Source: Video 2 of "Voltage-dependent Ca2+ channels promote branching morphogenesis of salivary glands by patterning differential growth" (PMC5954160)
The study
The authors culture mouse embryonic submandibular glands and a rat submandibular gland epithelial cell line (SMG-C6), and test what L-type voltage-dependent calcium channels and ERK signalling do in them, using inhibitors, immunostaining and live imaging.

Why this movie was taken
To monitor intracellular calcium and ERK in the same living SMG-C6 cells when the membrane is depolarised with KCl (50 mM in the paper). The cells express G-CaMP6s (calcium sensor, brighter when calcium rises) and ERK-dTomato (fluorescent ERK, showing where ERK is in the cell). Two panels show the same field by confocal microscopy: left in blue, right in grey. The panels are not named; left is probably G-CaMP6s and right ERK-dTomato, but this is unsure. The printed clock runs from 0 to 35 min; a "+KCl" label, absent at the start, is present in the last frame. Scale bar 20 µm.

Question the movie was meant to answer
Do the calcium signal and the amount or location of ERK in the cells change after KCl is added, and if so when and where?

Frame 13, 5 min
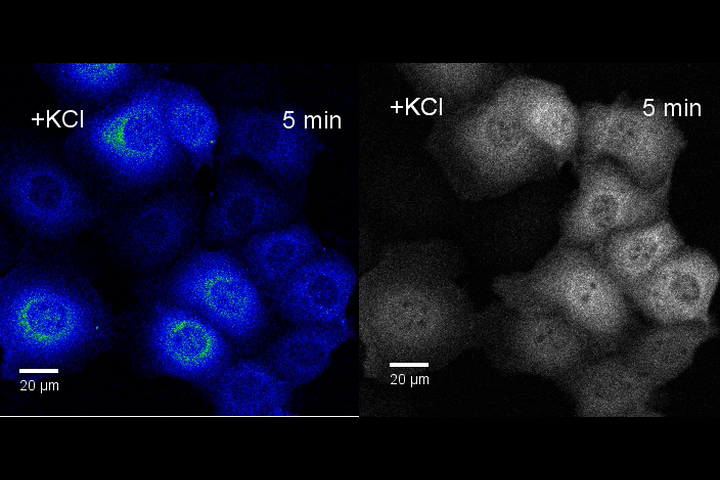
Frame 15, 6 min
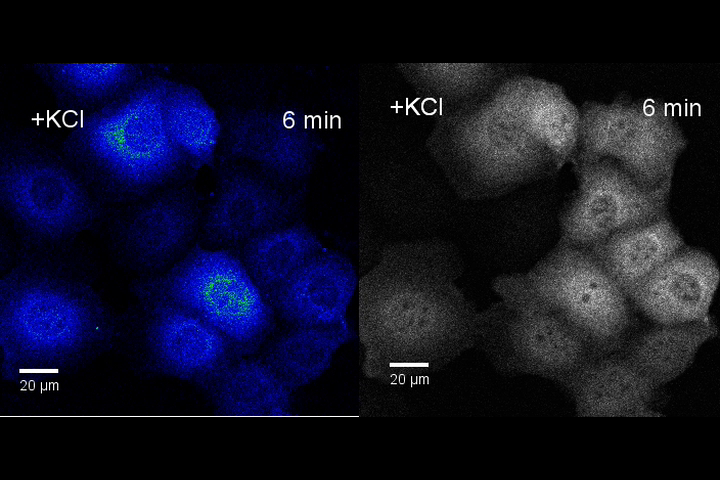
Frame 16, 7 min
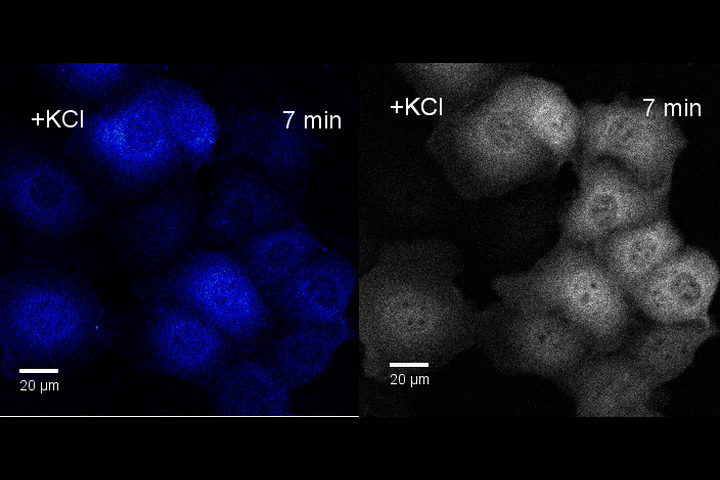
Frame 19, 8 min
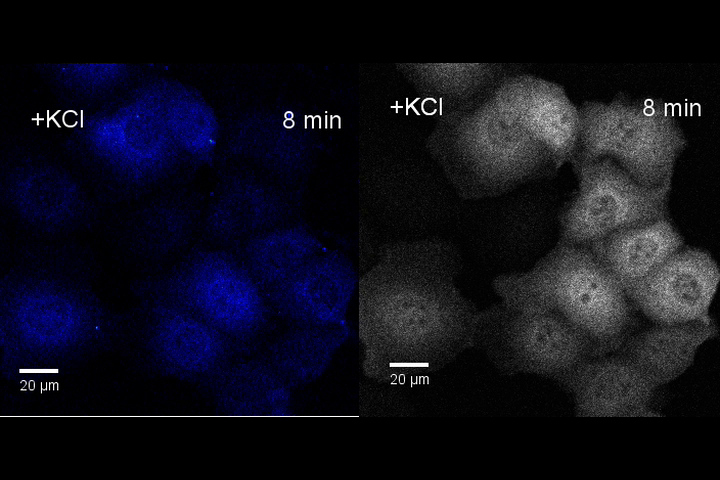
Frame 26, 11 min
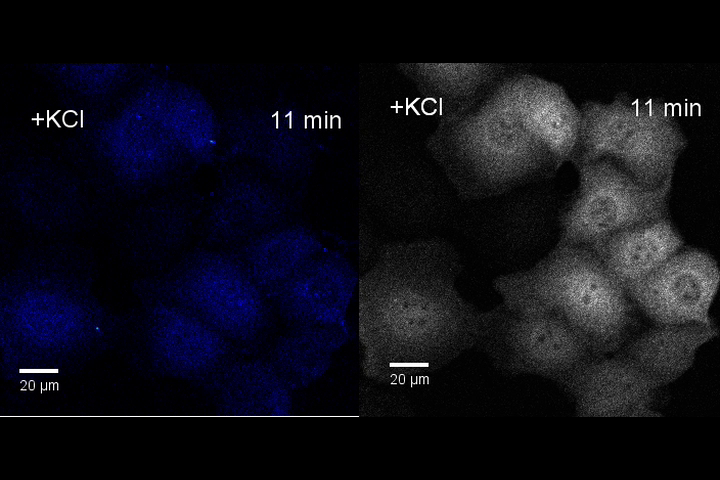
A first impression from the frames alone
Touching epithelial cells draw apart after KCl, and the gap keeps growing long after calcium has fallen. Seen in both panels: the gap is stable before KCl, starts to widen around the calcium rise and more than doubles by the end (about 500 to 1350 µm² in the earlier notes). The central cell's extension shortens and its edge becomes smooth and concave, and the facing edges also withdraw. Calcium settles by about 11 min but widening continues for over 20 min, so the movement does not follow calcium itself. Inference: KCl may start a lasting contraction or loss of adhesion, for example through Rho kinase and myosin or through ERK-driven edge changes. Osmotic shrinkage should be largely complete within minutes, so it fits the long, steady part poorly. The background asks only about calcium and ERK.

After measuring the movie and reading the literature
Gaps slowly widen between cells around KCl addition
In one movie of salivary gland cells, four of five gaps between cells grew after potassium was added, but some edges were already pulling back and there is no untreated movie, so the cause cannot be told.

The tests that would show cause (cells without KCl, with matched osmolarity, or with inhibitors) are not among the paper's movies. What follows describes one field.

Cells do draw back. Of five gap sites I picked by eye, four grew and one rose only 3-4%. The main gap grew 1.6 to 2.3 fold depending on threshold, ending near 1220-1380 µm², still widening at 18-25 µm²/min in the last 15 min. Drift is below 0.4 µm and brightness of background and dim cells is steady. Calcium peaked at 5.5 min and was below its start by 8 min, so the widening does outlast it.

Whether the gap was stable before KCl has two answers. Net change over the first 5 min is small. Within it the area dips and then rises at 18-25 µm²/min, as fast as later. In the left cell 5 of 10 rows had withdrawn 1.7-6.0 µm before KCl; at one of them the pace carried on through KCl and slowed by 7-9 min, and the cell's upper rows withdrew only after 20 min. In the central cell 5 of 8 rows were advancing before KCl and 3 withdrawing; 6 of 8 moved little until 10 min, then all 8 withdrew for the rest of the movie. The steady growth in area is therefore a relay of edges, not one onset.

Two results favour KCl. Gap solidity stays at 0.61-0.62 until KCl and then climbs to 0.93, and most central rows reverse direction. Against it stand the early withdrawal, the varied lags, the bottom gap and two outer borders that barely move, and the paper's one pictured KCl-treated cell, whose outline hardly changes in 20 min (by eye, one cell). Fading protrusion is suggested in the main gap but not in the pooled area elsewhere. Neither myosin nor actin was imaged, so mechanism is inference. Serum starvation and light exposure remain possible.

The paper uses this movie for calcium and nuclear ERK only. The nearest paper I opened shows a lasting RhoA/ROCK-dependent contraction of arterial muscle under high K+. If KCl were the cause here, the new part would be gap opening in a salivary cell line. Kidney epithelial work that I recall, but did not retrieve, would make even that largely expected. Verdict: real withdrawal, partly under way before KCl, cause undetermined, low interest without controls.

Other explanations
1. KCl starts a lasting contraction or loss of protrusion (Rho kinase/myosin, or Ras-ERK): 30%. For: rim change and 8 of 8 central rows after KCl; ERK ratio stays raised in 4 of 4 nuclei measured and in Fig. 3G. Against: 5 of 10 left-cell rows and 2-3 of 8 central rows withdrew before KCl; central lag usually 3-7 min; bottom gap and two outer borders barely move; Fig. 3I (0 of 1). Neither contraction nor myosin was imaged.
2. Light damage, starvation or handling: 15%. For: repeated two-colour confocal imaging; Methods give serum starvation of at least 4 h before experiments, not tied by name to this movie. Against: no blebbing or rounding seen. Needs an unstimulated movie.
3. Osmotic effect of added KCl (solution osmolarity not found in the passages read): 5%. Against: continues 30 min, outer borders barely move, brightness of three peripheral patches is flat or falls.
4. Drift, bleaching or repeated frames: under 1%.

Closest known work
Nearest opened: PMC11959149 (passages): 60 mM K+ gives rat arterial smooth muscle a fast calcium/MLCK-linked contraction and a sustained RhoA/ROCK one; Rhosin blocks mainly the sustained part. Same: high K+, brief first phase, longer later phase. Differs: muscle strip and force; here epithelial outlines with no force, Rho or inhibitor data. Left as new, if KCl is the cause: gap opening in a salivary cell line outlasting calcium.
PMC12429383 (passages): same tissue, RhoGEFs/RhoGAPs.
PMC11378911 (passages; abstract): Rho active in edge retraction of endothelial cells; no KCl.
PMC12984664 (opened for 'depolari', no match).
From memory only, not retrieved: kidney tubular papers (Szászi, Kapus and colleagues) linking depolarisation to ERK, GEF-H1, Rho, myosin phosphorylation and leak. A lead, not a test; if right, a KCl effect would be largely expected.

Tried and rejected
Drift, bleaching and repeated frames as causes. Dating onset from gap area: the bend moved 8-14 min with threshold and start. My own earlier reading that central withdrawal begins only after KCl: narrowed, since 2 of 8 rows (238, 242) withdrew 1.4-3.6 µm before it at thresholds 8 and 12. My earlier reading that the left cell simply stops: its upper rows withdraw late. Traces on the dim cell, y194 and y118 discarded because thresholds jump across overlapping dim cells; left-cell rows 206-214 at threshold 16 are noisy for the same reason. Whole-field uncovered area not used, it fluctuates by hundreds of µm². Patch tracking gave nuclear shifts mostly under 2 px, central about 4, upper large cell about 5, used only as a rough sign. Ten searches found no epithelial KCl withdrawal paper.

